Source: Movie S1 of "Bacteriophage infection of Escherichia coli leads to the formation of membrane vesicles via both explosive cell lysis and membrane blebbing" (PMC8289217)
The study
The authors add lytic phage T4 or T7 to E. coli K-12 strain MG1655, follow the cells by live microscopy, and ask whether phage infection is linked to the formation of membrane vesicles.

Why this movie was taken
It belongs to the low-magnification, population-level set, which compares T4 phage, T7 phage and a phage-buffer control. By file order this should be the T4-treated sample (multiplicity of infection 0.1), but the file's caption does not name the treatment, so T7 cannot be fully excluded. Early log-phase cells were mixed with phage and spotted on LB medium solidified with gellan gum. Single panel, phase contrast, no fluorescent marker; intact bacteria appear as dark thin rods. One frame per minute for 1 h at 37 °C; printed clock runs from 0 to 60 min. Scale bar probably 20 µm, as in the matching figure.

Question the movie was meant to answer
What happens to the individual bacteria in the field over the hour after phage is added, in how many of them, and when?

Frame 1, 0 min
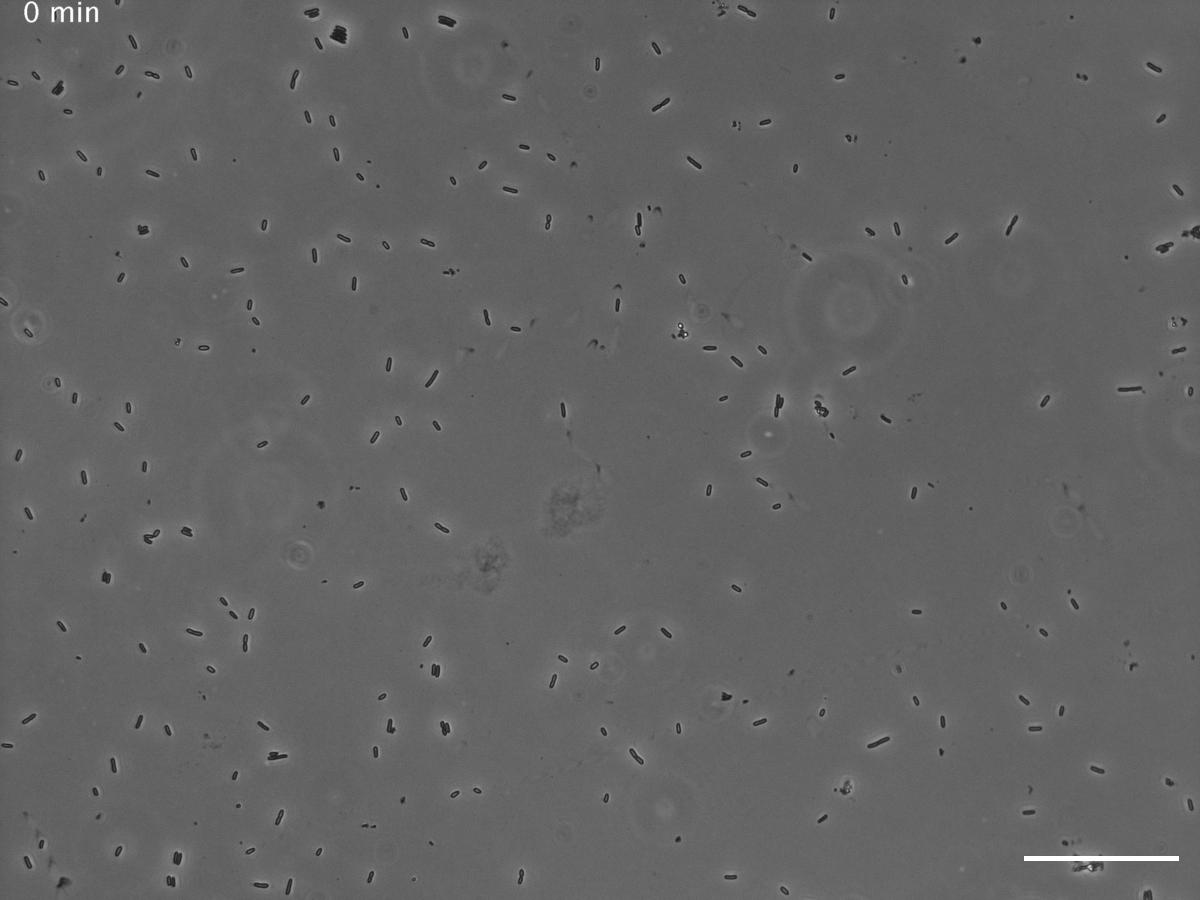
Each rod is a single E. coli cell: dense cytoplasm held at turgor pressure by a thin peptidoglycan wall between inner and outer membranes. On LB at 37 °C, such cells normally elongate and divide about every 20 to 30 minutes, building microcolonies. A lytic phage redirects this growth. T4 and T7 bind lipopolysaccharide (T4 also OmpC), inject DNA and turn the host's machinery to making virions; then holin opens the inner membrane, endolysin cuts the wall and spanins disrupt the outer membrane. In other work, lysis follows in roughly 20 to 25 minutes for T4 and its relatives [PMC6832632] and about 15 minutes for T7 [PMC8365609]. The experiment asks which cells grow, which burst, and whether their membranes leave vesicles. Phase contrast can report this because cells look dark while their cytoplasm is dense and should fade when it spills.

At the start, well over a hundred cells lie scattered as intact dark rods, mostly single and around 2 µm long; some are longer or pinched at midcell, so division was under way, and a few lie side by side. If the ratio is 0.1, random adsorption would infect at most about one cell in ten initially, and nothing here distinguishes them. Irregular specks and clumps are already present, so they cannot be counted as later lysis remains.

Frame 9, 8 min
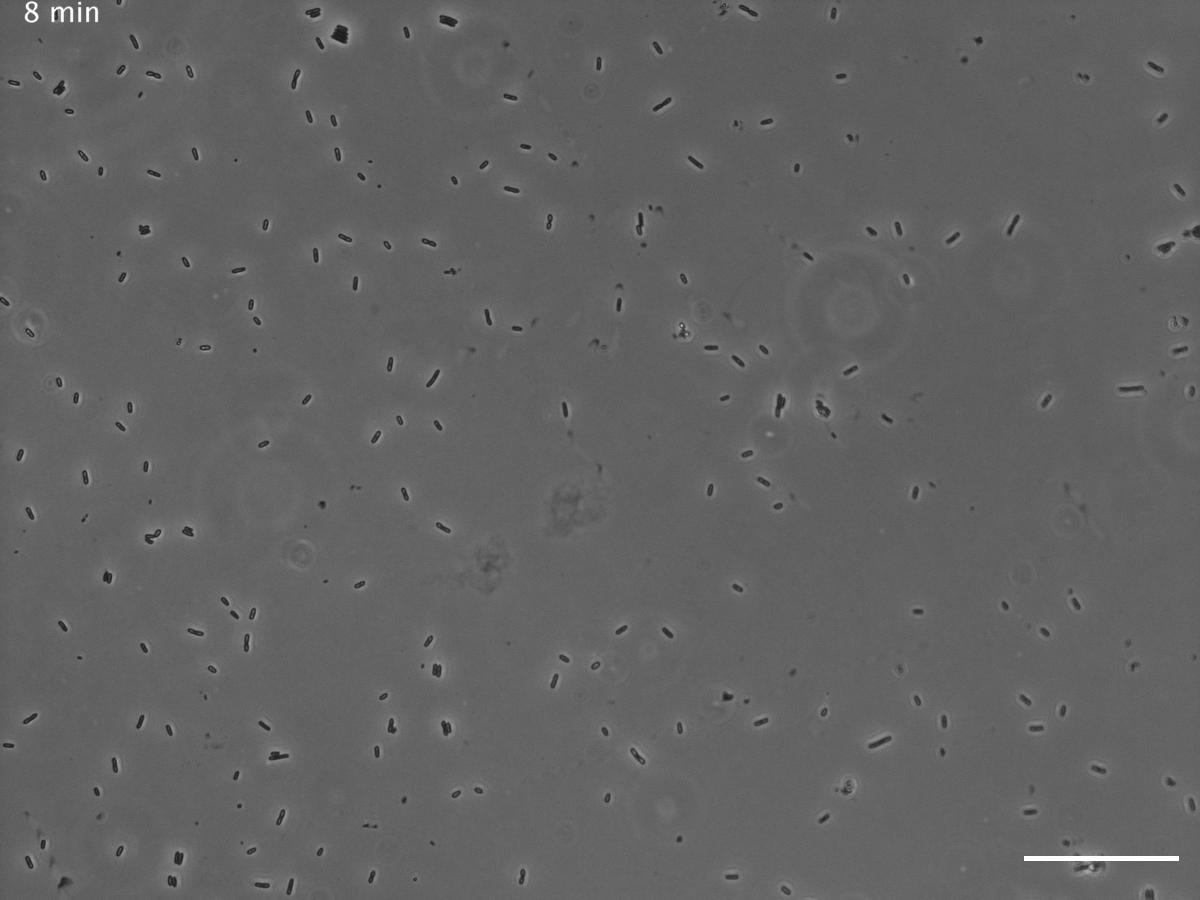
The population stays intact through these eight minutes but is not growing, so most cells have probably already been taken over by phage. I find no rod that fades or bursts, pinched cells have not clearly separated into daughters, and the typical rod keeps its starting length to within about 1%. In other work, T4 shuts off host transcription and starts breaking down the host chromosome within minutes, yet the envelope holds until lysis proteins act. A cell making phage can therefore stay dark and rod-shaped, and unchanged contrast does not mean uninfected. Phage met the cells before the clock started, so the age of infection is somewhat greater than the printed time.

A lag after transfer to the gellan pad does not explain the standstill well. One isolated short rod is already about a tenth longer, so this pad allows growth. In the study's companion movie that appears to be the buffer control, cells gain about an eighth in area over the same eight minutes. If arrest does report infection, far more than one cell in ten carries phage, which an input ratio of 0.1 would not give.

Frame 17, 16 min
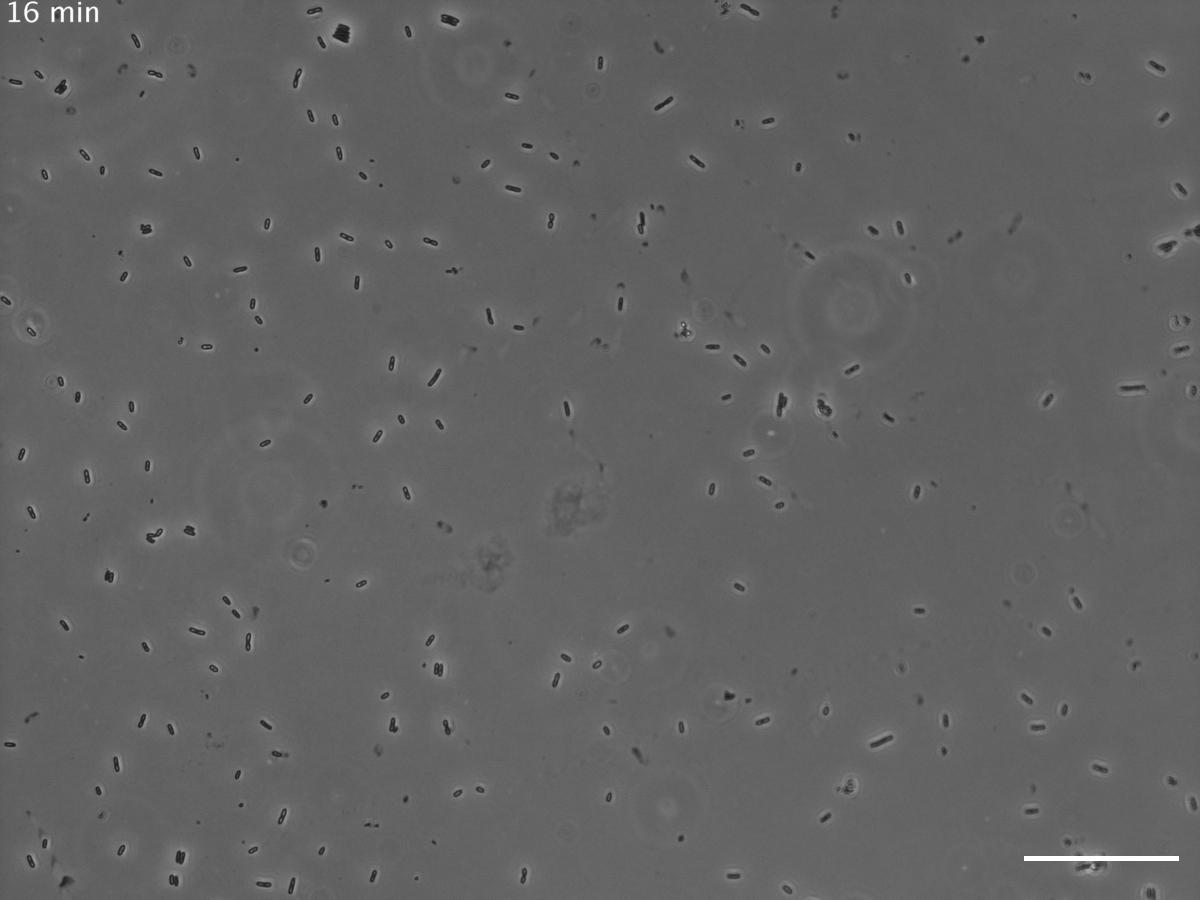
The first infected cells are now lysing, ending their latent period. The earliest is a long rod pinched at midcell: one half empties at 9 min and the other a minute later, so the septum had probably already sealed the two daughters apart. From 13 min more scattered rods abruptly lose their dark cytoplasm; by 16 min about 20 have become pale, blurred remnants in place, while their neighbours stay sharp and dark, which argues against a focus change. One cell shortens by about a quarter and widens at 12 min and is a ghost a minute later, as if its cut wall stopped holding the rod shape just before the envelope failed. This speed fits holin-triggered collapse: once endolysin reaches the wall, turgor expels the cytoplasm, presumably with virions, within seconds to a minute. Vesicles are too small to identify here.

Roughly one cell in ten has burst, but this is probably only the front of a larger infected group: the dense rods still have their starting lengths, while one exceptional cell is about a fifth longer. Phage from these bursts would need another latent period to lyse neighbours.

For T4, a first burst at 9 min implies adsorption about ten minutes or more before the clock, in keeping with growth having stopped by the first frames. The study's other phage-treated companion movie starts lysing sooner, by 3 to 5 min, and is probably T7, so T4 is favoured here without being proven.

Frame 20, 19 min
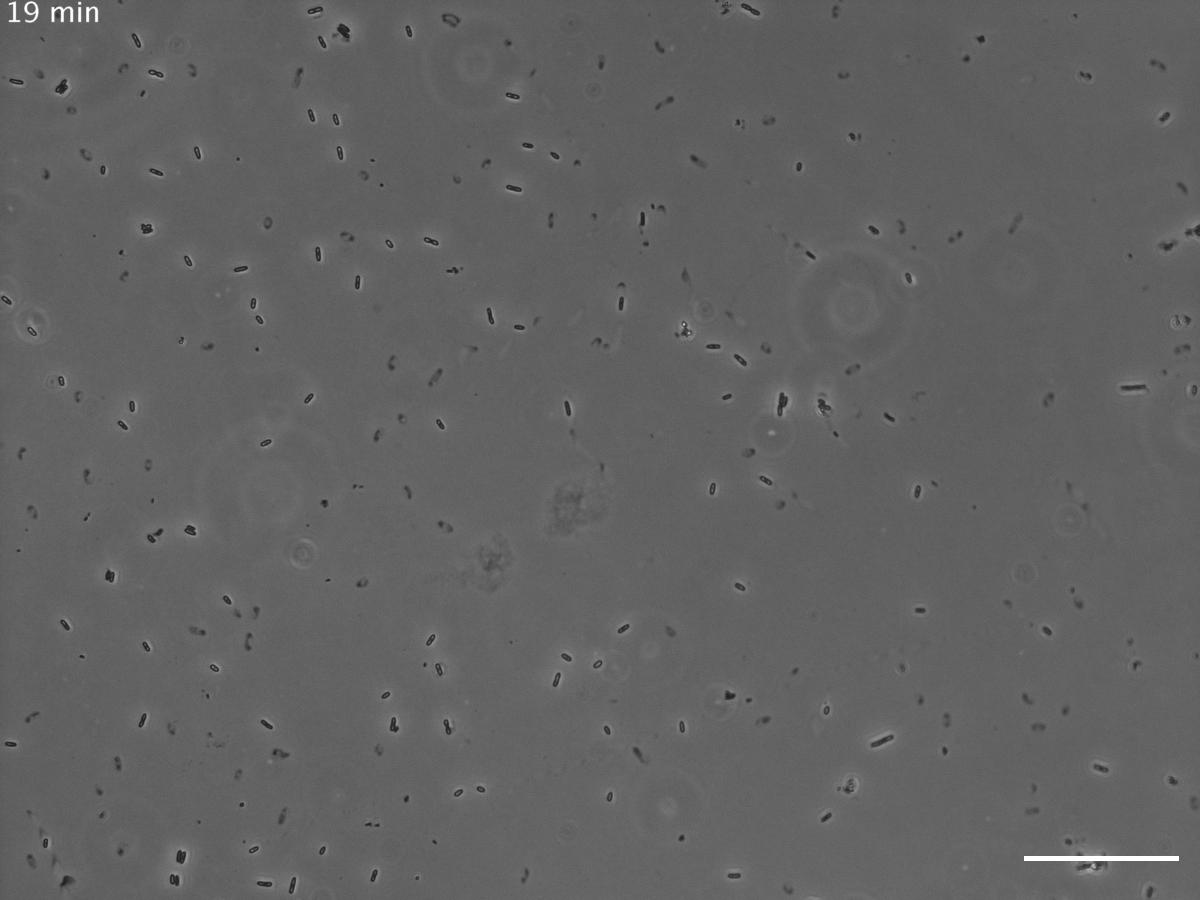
Infected cells are now lysing in a nearly synchronous wave: about 60 of the remaining rods go from dense to ghost in three minutes, most within about one frame, so nearly half the population is gone. Synchrony suggests these cells were infected at similar times and that holin is reaching its threshold in many of them together. Within close pairs, one cell bursts while its neighbour stays dense, so each cell is probably timing its own lysis. The ghosts stay in place, often bent or shrunken, as expected once a cut wall no longer holds shape.

About half lysed implies at least 0.6 to 0.7 adsorbed phage per cell, well above a ratio of 0.1. Phage freed since 9 min have had too little time to cause this if they are T4, so effective input was higher or a round of infection preceded imaging. The remaining dense rods have still not elongated, apart from one cell now about a quarter longer than at the start, so most are probably infected and awaiting lysis; some may be in lysis inhibition if this is T4.

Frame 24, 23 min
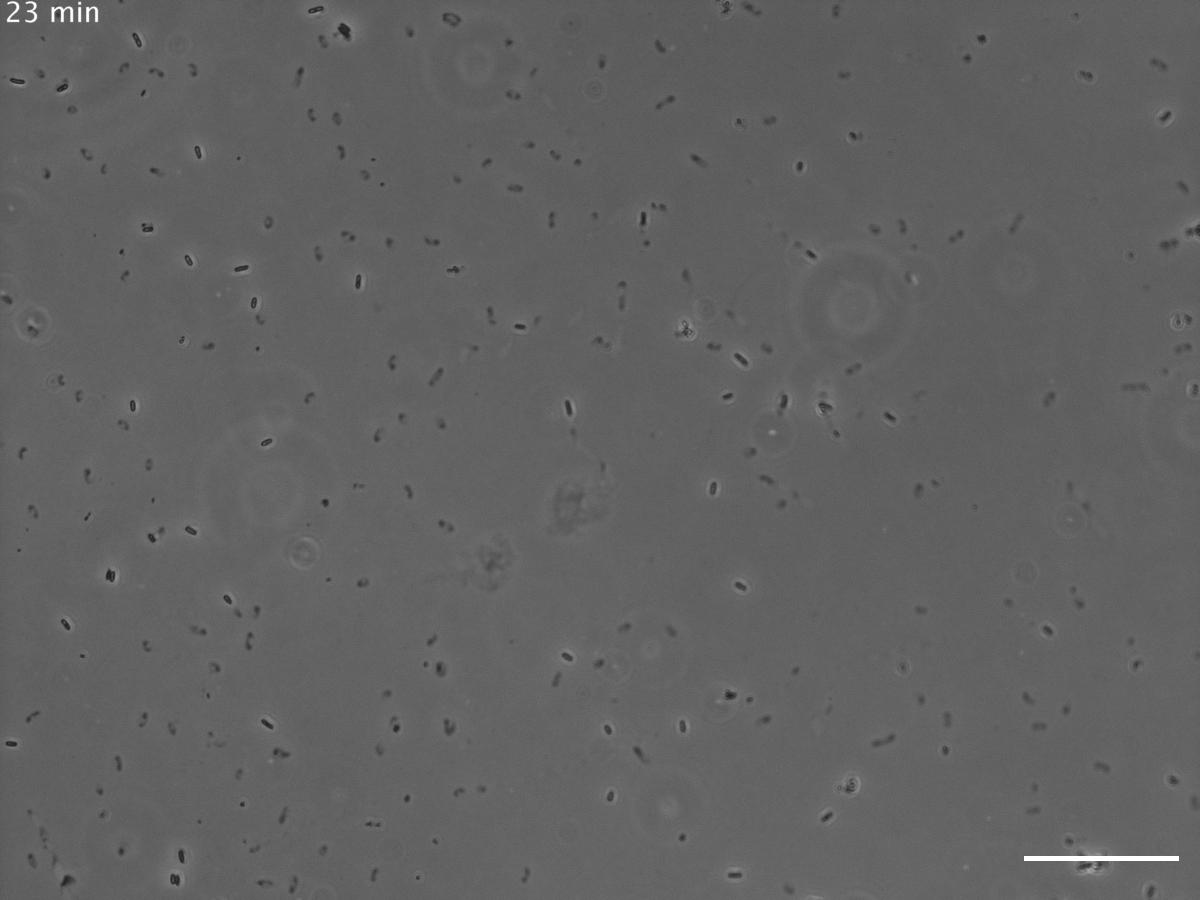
The lysis wave continues cell by cell: about half of the rods still dense at 19 min collapse into ghosts over these four minutes. Around 40 dense rods remain, so roughly three quarters of the starting population has burst. The number bursting each minute stays similar while the pool shrinks, so each survivor's risk is not falling, which suggests many were also infected but reach the holin threshold later. Two long rods lyse too, and neighbours often burst a minute or more apart, in keeping with each cell timing its own lysis.

Losing this many cells raises my estimate to about 1.4 adsorbed phage per cell, if one early round caused it. Phage freed in the first bursts, from 9 min, could perhaps contribute if this is T7, but hardly if it is T4. Continuing collapse argues against lysis inhibition in most late cells, though some may be held that way. Nearly all remaining rods keep their starting length, as phage shutoff would predict. One isolated rod is the exception: it is now about a third longer than at the start and is probably an uninfected or resistant cell growing among the ghosts.

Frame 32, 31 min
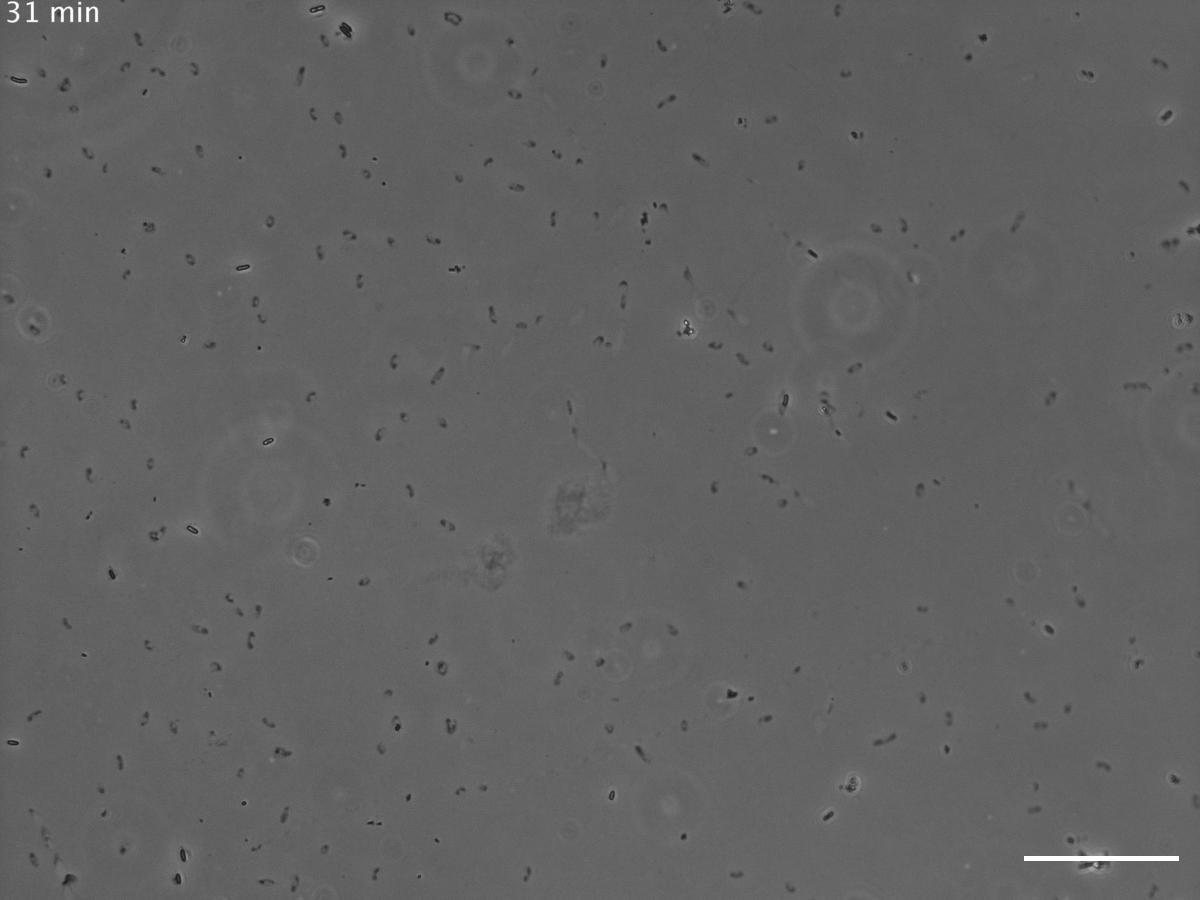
The lysis wave is running out because few intact hosts remain: about 25 of the 40 dense cells burst in these eight minutes, leaving roughly 15, a tenth of the starting population or less. Most collapse by about 27 min, then losses thin out; one long rod stays dense until 28 min and is a ghost by 30 min. A single early round would now need about two or more adsorbed phage per cell. A second round could contribute to the latest losses, more easily for T7 than T4.

One survivor is clearly growing: the isolated rod is now about one and a half times its starting length and slightly curved. It has lengthened steadily, at close to the pace of cells in the apparent buffer-control movie, so it probably carries no productive infection. The other dense rods have kept their length, which argues that they are not healthy uninfected cells. If this is T4, some may be lysis-inhibited: virions released nearby can superinfect a cell, and antiholin then restrains holin. Their pale centres probably reflect a slight focus shift, since their outlines stay sharp.

Earlier ghosts persist in place, so lysis empties the cell without quickly dissolving its envelope; vesicles remain unresolved.

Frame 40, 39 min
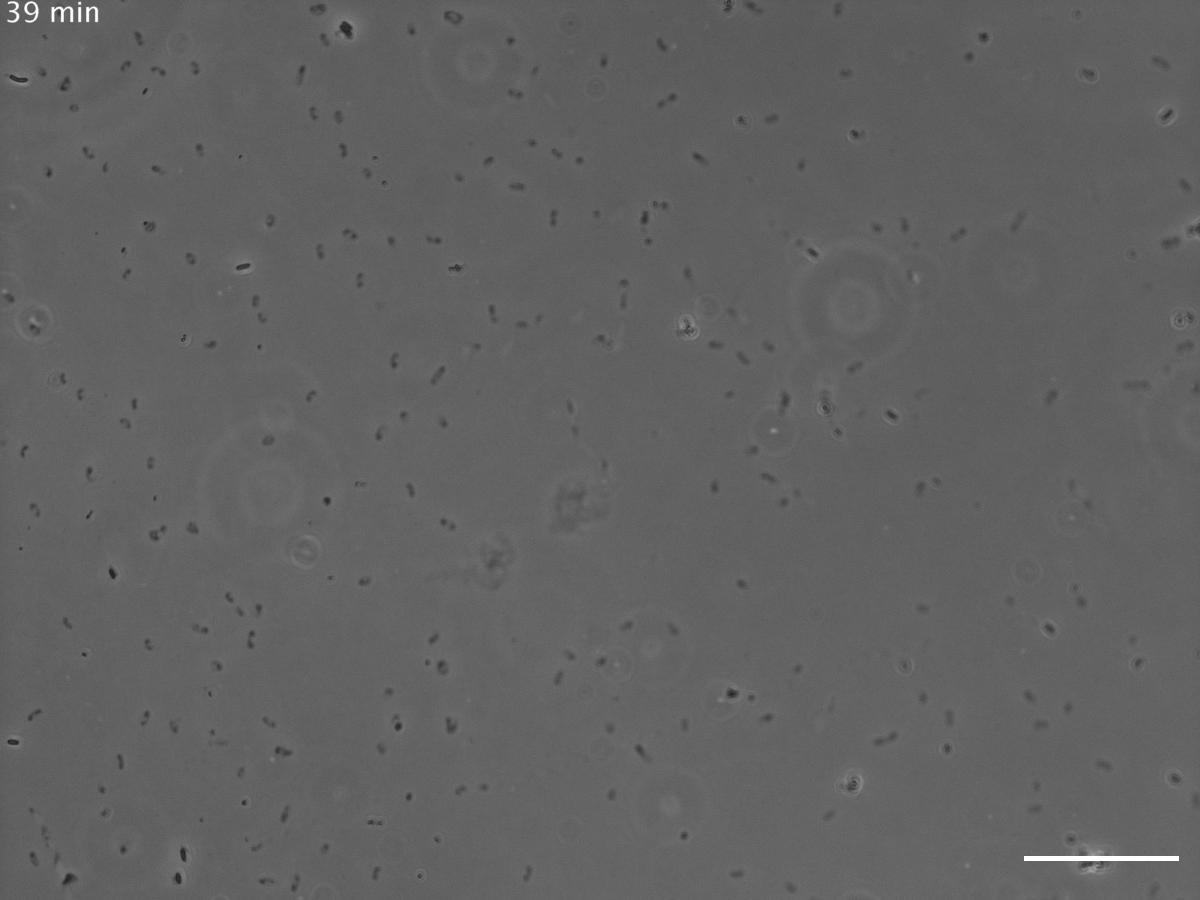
The tail of the lysis wave is taking the last phage-filled cells one at a time: about six of the roughly 15 remaining dense rods burst in these eight minutes, leaving about ten. Three have become ghosts by 32 min, and others follow at 34, 36 and 38 min. The one lost at 36 min keeps its full length and dense outline through 35 min, then is a broad, swollen ghost a minute later, so any rounding came within the frame interval, as expected when endolysin cuts the wall quickly.

The risk per survivor now seems lower than during the main wave, though the numbers are small. These late bursts could be slow first-round infections, cells leaving lysis inhibition (if T4), or a second round, since even T4 released by 16 min has now had 20 minutes or more.

The one growing cell continues, now about 1.7 times its starting length and curved, despite phage released from lysing cells in the field. Most of the other survivors have not clearly elongated or divided, which makes simple escape from infection unlikely for them. The slight fading of older ghosts coincides with focus drift, so it does not show envelope breakdown.

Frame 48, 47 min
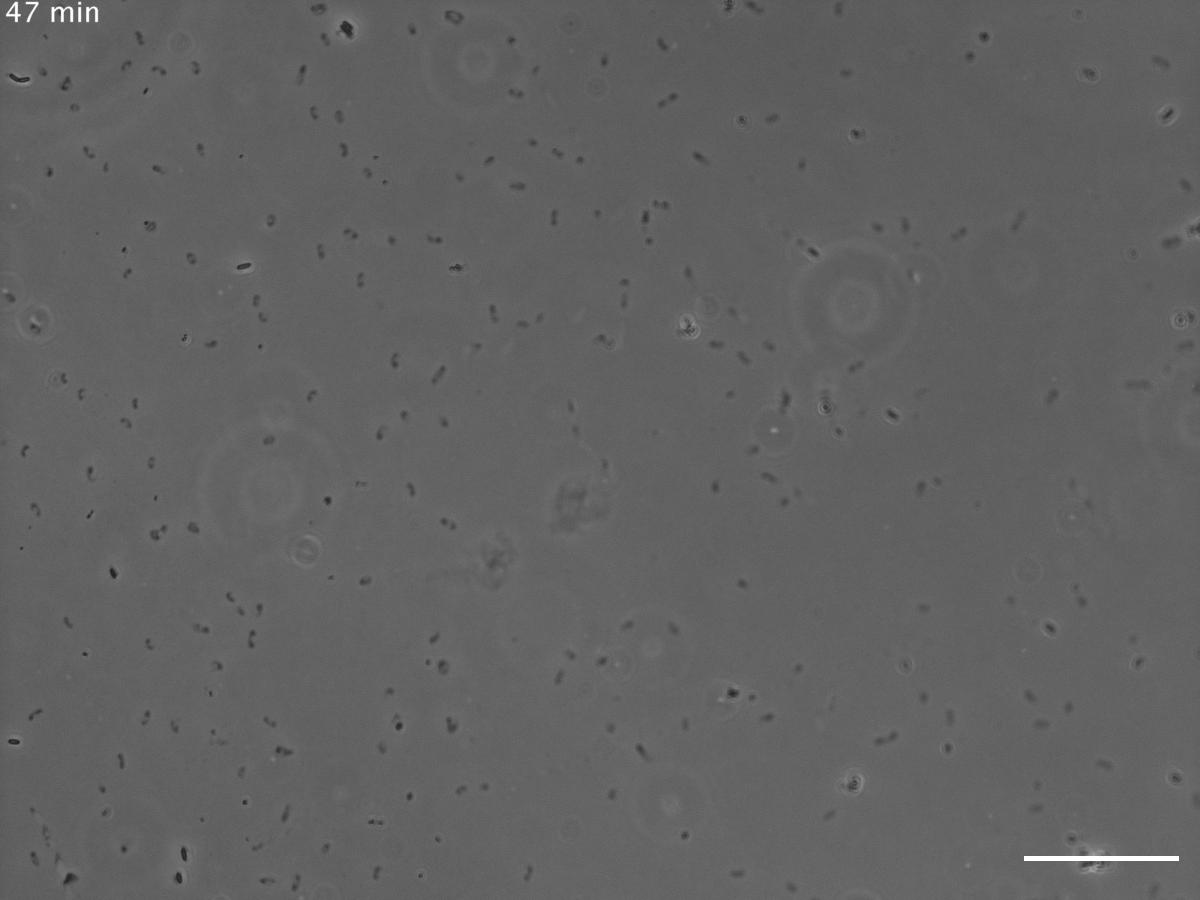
Lysis has paused, while one uninhibited cell keeps growing. I find no clear new burst in these eight minutes, and the roughly ten dense rods left at 39 min are still dense and rod-shaped, with only small contrast shifts that match focus drift. Had they kept the previous interval's risk, about four should have burst, so the survivors are probably different from the main wave rather than its slow end, though the count is small.

They are not all alike. The growing rod has now reached about twice its starting length, and from about 45 min it bends at midcell into two straighter arms, as when a septum forms and the daughters begin to swing apart. It is probably completing a normal cell cycle and so is not under phage control. The other survivors still neither elongate clearly nor divide after 47 min at 37 °C. If this is T4, lysis inhibition fits them well: superinfecting virions from the many burst neighbours would keep holin restrained while phage accumulate inside. Stalled infection, or cells dormant or dead from the start, would look the same, and T7 would favour these.

The ghosts hold their places and bent shapes, so enough envelope remains to keep each remnant together at least half an hour after the earliest bursts.

